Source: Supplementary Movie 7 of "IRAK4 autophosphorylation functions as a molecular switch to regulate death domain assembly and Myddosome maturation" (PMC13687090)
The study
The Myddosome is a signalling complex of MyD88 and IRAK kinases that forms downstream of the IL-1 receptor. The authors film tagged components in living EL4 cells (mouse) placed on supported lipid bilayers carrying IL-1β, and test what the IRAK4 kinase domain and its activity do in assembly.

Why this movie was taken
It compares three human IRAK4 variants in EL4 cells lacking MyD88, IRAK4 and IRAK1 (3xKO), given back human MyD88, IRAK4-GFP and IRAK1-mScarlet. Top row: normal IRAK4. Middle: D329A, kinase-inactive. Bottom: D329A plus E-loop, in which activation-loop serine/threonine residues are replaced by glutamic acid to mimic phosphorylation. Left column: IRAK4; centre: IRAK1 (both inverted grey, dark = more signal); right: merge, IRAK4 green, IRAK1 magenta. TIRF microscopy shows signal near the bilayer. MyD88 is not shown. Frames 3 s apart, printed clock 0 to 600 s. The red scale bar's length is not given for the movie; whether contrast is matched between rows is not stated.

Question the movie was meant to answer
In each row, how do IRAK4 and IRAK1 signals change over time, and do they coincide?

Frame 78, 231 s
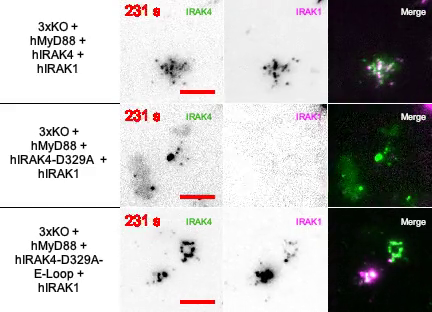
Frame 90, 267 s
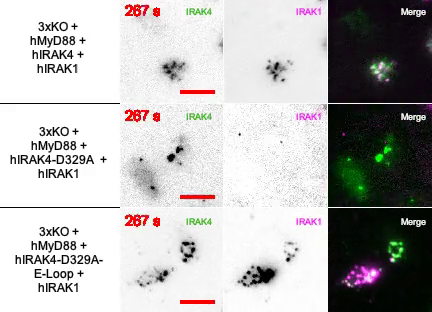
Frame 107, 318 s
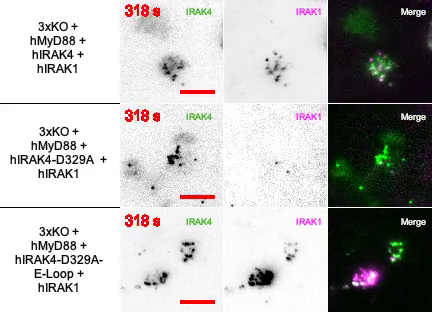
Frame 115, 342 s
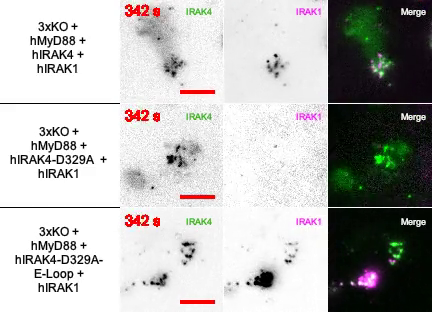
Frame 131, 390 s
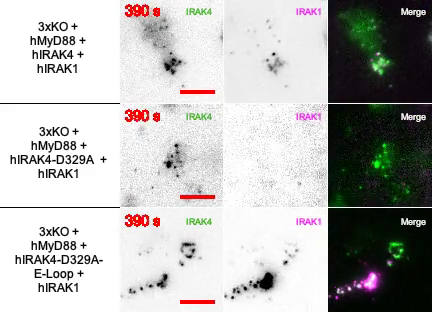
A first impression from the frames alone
IRAK1-rich, IRAK4-poor punctum persists at the pole facing the neighbouring cell, then moves toward that cell. Seen: the second cell's ring has strong IRAK4 and weak IRAK1, but the end facing the IRAK1-rich first cell holds a punctum with the opposite balance. It lasts for minutes, then sharpens, separates and moves toward the first cell near the end. IRAK1-positive puncta also lie in this gap at about 50-90 s. Inference: one explanation is a local assembly on a thin protrusion of the first cell, with its larger IRAK1 pool. Others are IRAK1 retained after IRAK4 leaves, or membrane material passed between cells. IRAK1-rich particles with little IRAK4 do not fit a simple fixed-ratio IRAK4 platform.

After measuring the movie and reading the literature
IRAK1-rich spot between cells resembles the neighbour's spots
In one movie, one signalling spot arrived at the edge of a cell from the gap beside it, kept a protein balance unlike that cell's own spots and closer to its neighbour's, and later moved back into the gap showing much less IRAK4; which cell it belongs to was not tested.

What cannot be settled comes first. No membrane is labelled, so the owner of this punctum is untested. The video is clipped and compressed, with no bleaching control, so a true loss of IRAK4 relative to IRAK1 is untested. Everything below concerns one punctum, in one pair of cells, in one movie.

In the E-loop row the lower-left cell is IRAK1-rich, and the upper-right cell forms a ring strong in IRAK4 and weak in IRAK1. The first reader reported an IRAK1-rich, IRAK4-poor punctum at the ring's near pole that later moves toward the other cell. The punctum is real and in register. Its history differs from that description. It can be followed in 189 of 189 frames from the gap at 36 s to the ring's pole at about 81 s, and back into the gap by 600 s, with one stretch (f115-125) where two IRAK1 peaks are equally bright. On arrival it had a coincident IRAK4 peak in every frame of f13-25, so it was not IRAK4-poor. When isolated again, displayed IRAK4 was about 72% lower; the ring's fell 35%. IRAK1 was clipped in all 13 early frames, so its change is unknown. Much of the sudden late drop is separation from a green-rich neighbour.

Measured with one method, its IRAK1/IRAK4 ratio exceeded every ring punctum in 162 of 162 frames. A local background keeps this in 80 of 80 frames of four windows but not in the other two (7 of 31, 0 of 51). The early ratio lies inside the first cell's range; the late one is above that cell's 95th percentile with one background and inside with the other. I therefore favour, at about 0.5, an ordinary assembly on the first cell's edge or a fine process. Sorted but not clonal expression would make neighbours differ (inference). A second-cell outlier, a third cell or fragment, and transfer remain possible. Its inward run coincides with contraction of the second cell's own puncta, which counts against me.

No comparable exchange appeared in sampled frames of five other movies, none with E-loop; IRAK1-dominant puncta occur as a minority in S1, S2 and S5.

The paper uses the movie for restored recruitment and, where read, does not discuss per-punctum ratios; Supplementary Figs. 1 and 6 were viewed, main Fig. 5 was unavailable. The authors describe Myddosomes as stable without exchange. Nearest opened work reports moving, fusing and splitting puncta of uneven composition. A membrane dye and linear raw data would decide both open points.

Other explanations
1. Unusually IRAK1-rich punctum of the second cell (0.2). For: moves in with that cell's puncta, stays at its pole; IRAK1-dominant puncta occur as a minority in S1/S2; some ring outliers with local background. Against: 162 of 162 frames above the ring with global background.
2. Third cell, vesicle or detached fragment (0.15). For: IRAK1-positive puncta lie at y85-92, x50-58 in the first frames, apart from the first cell's footprint; isolated IRAK1 spots in S1 bottom. Against: no third footprint seen.
3. Transfer between cells (0.08). For: arrives and leaves through the gap. Against: never merges with the ring, never seen leaving or joining the first cell.
4. Display or registration artefact as the whole cause (0.07). For: clipped, compressed 8-bit video. Against: 0-1 px registration; ring puncta in the same frames have the opposite balance.
Overlay, not an owner: IRAK4 leaves while IRAK1 stays (0.2). For: IRAK4 -72% against ring -35%. Against: IRAK1 clipped in 13 of 13 early frames, bleaching uncontrolled, identity ambiguous at f115-125, and the source authors state that Myddosomes are stable without exchange.

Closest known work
Nearest opened: PMC8105725 (passages). EL4 cells on IL-1 bilayers; mobile MyD88 puncta fuse and split, and only a subset carries IRAK4. Same: moving puncta of uneven composition. Differs: in the passages read, no IRAK4/IRAK1 pair followed within one punctum and no comparison with a neighbouring cell.
PMC10561168 (passages): Myddosome clusters merge and split; fixed stoichiometry with 4 IRAK1 assumed. Differs: no IRAK1-rich particle with falling IRAK4.
PMC6166714 (passages): macrophage immunoprecipitation; total IRAK4, MyD88 and IRAK1 association stable up to 2 h. Points against rapid IRAK4 loss; bulk and TLR, not single puncta.
PMC6748831, PMC8231098, PMC11257967: abstracts only, precedents for shed or transferred membrane.
Left as new: one observation of a punctum at a cell-cell gap with the balance of neither ring and possibly of the neighbour, and a fall in displayed IRAK4 in that one punctum.

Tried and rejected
Gated tracking drifted onto the first cell and waypoint tracking jumped at f33; replaced by free peak following. First draft compared punctum and cell ratios measured with different apertures; replaced by one method in a check, which weakened the claim in two windows under local background. First-cell merge ratio in a check is clipped. Cross-movie ratios are not comparable in absolute terms. Bridge profile not decisive. Local-background values in the crowded first cell include negatives and are unreliable.

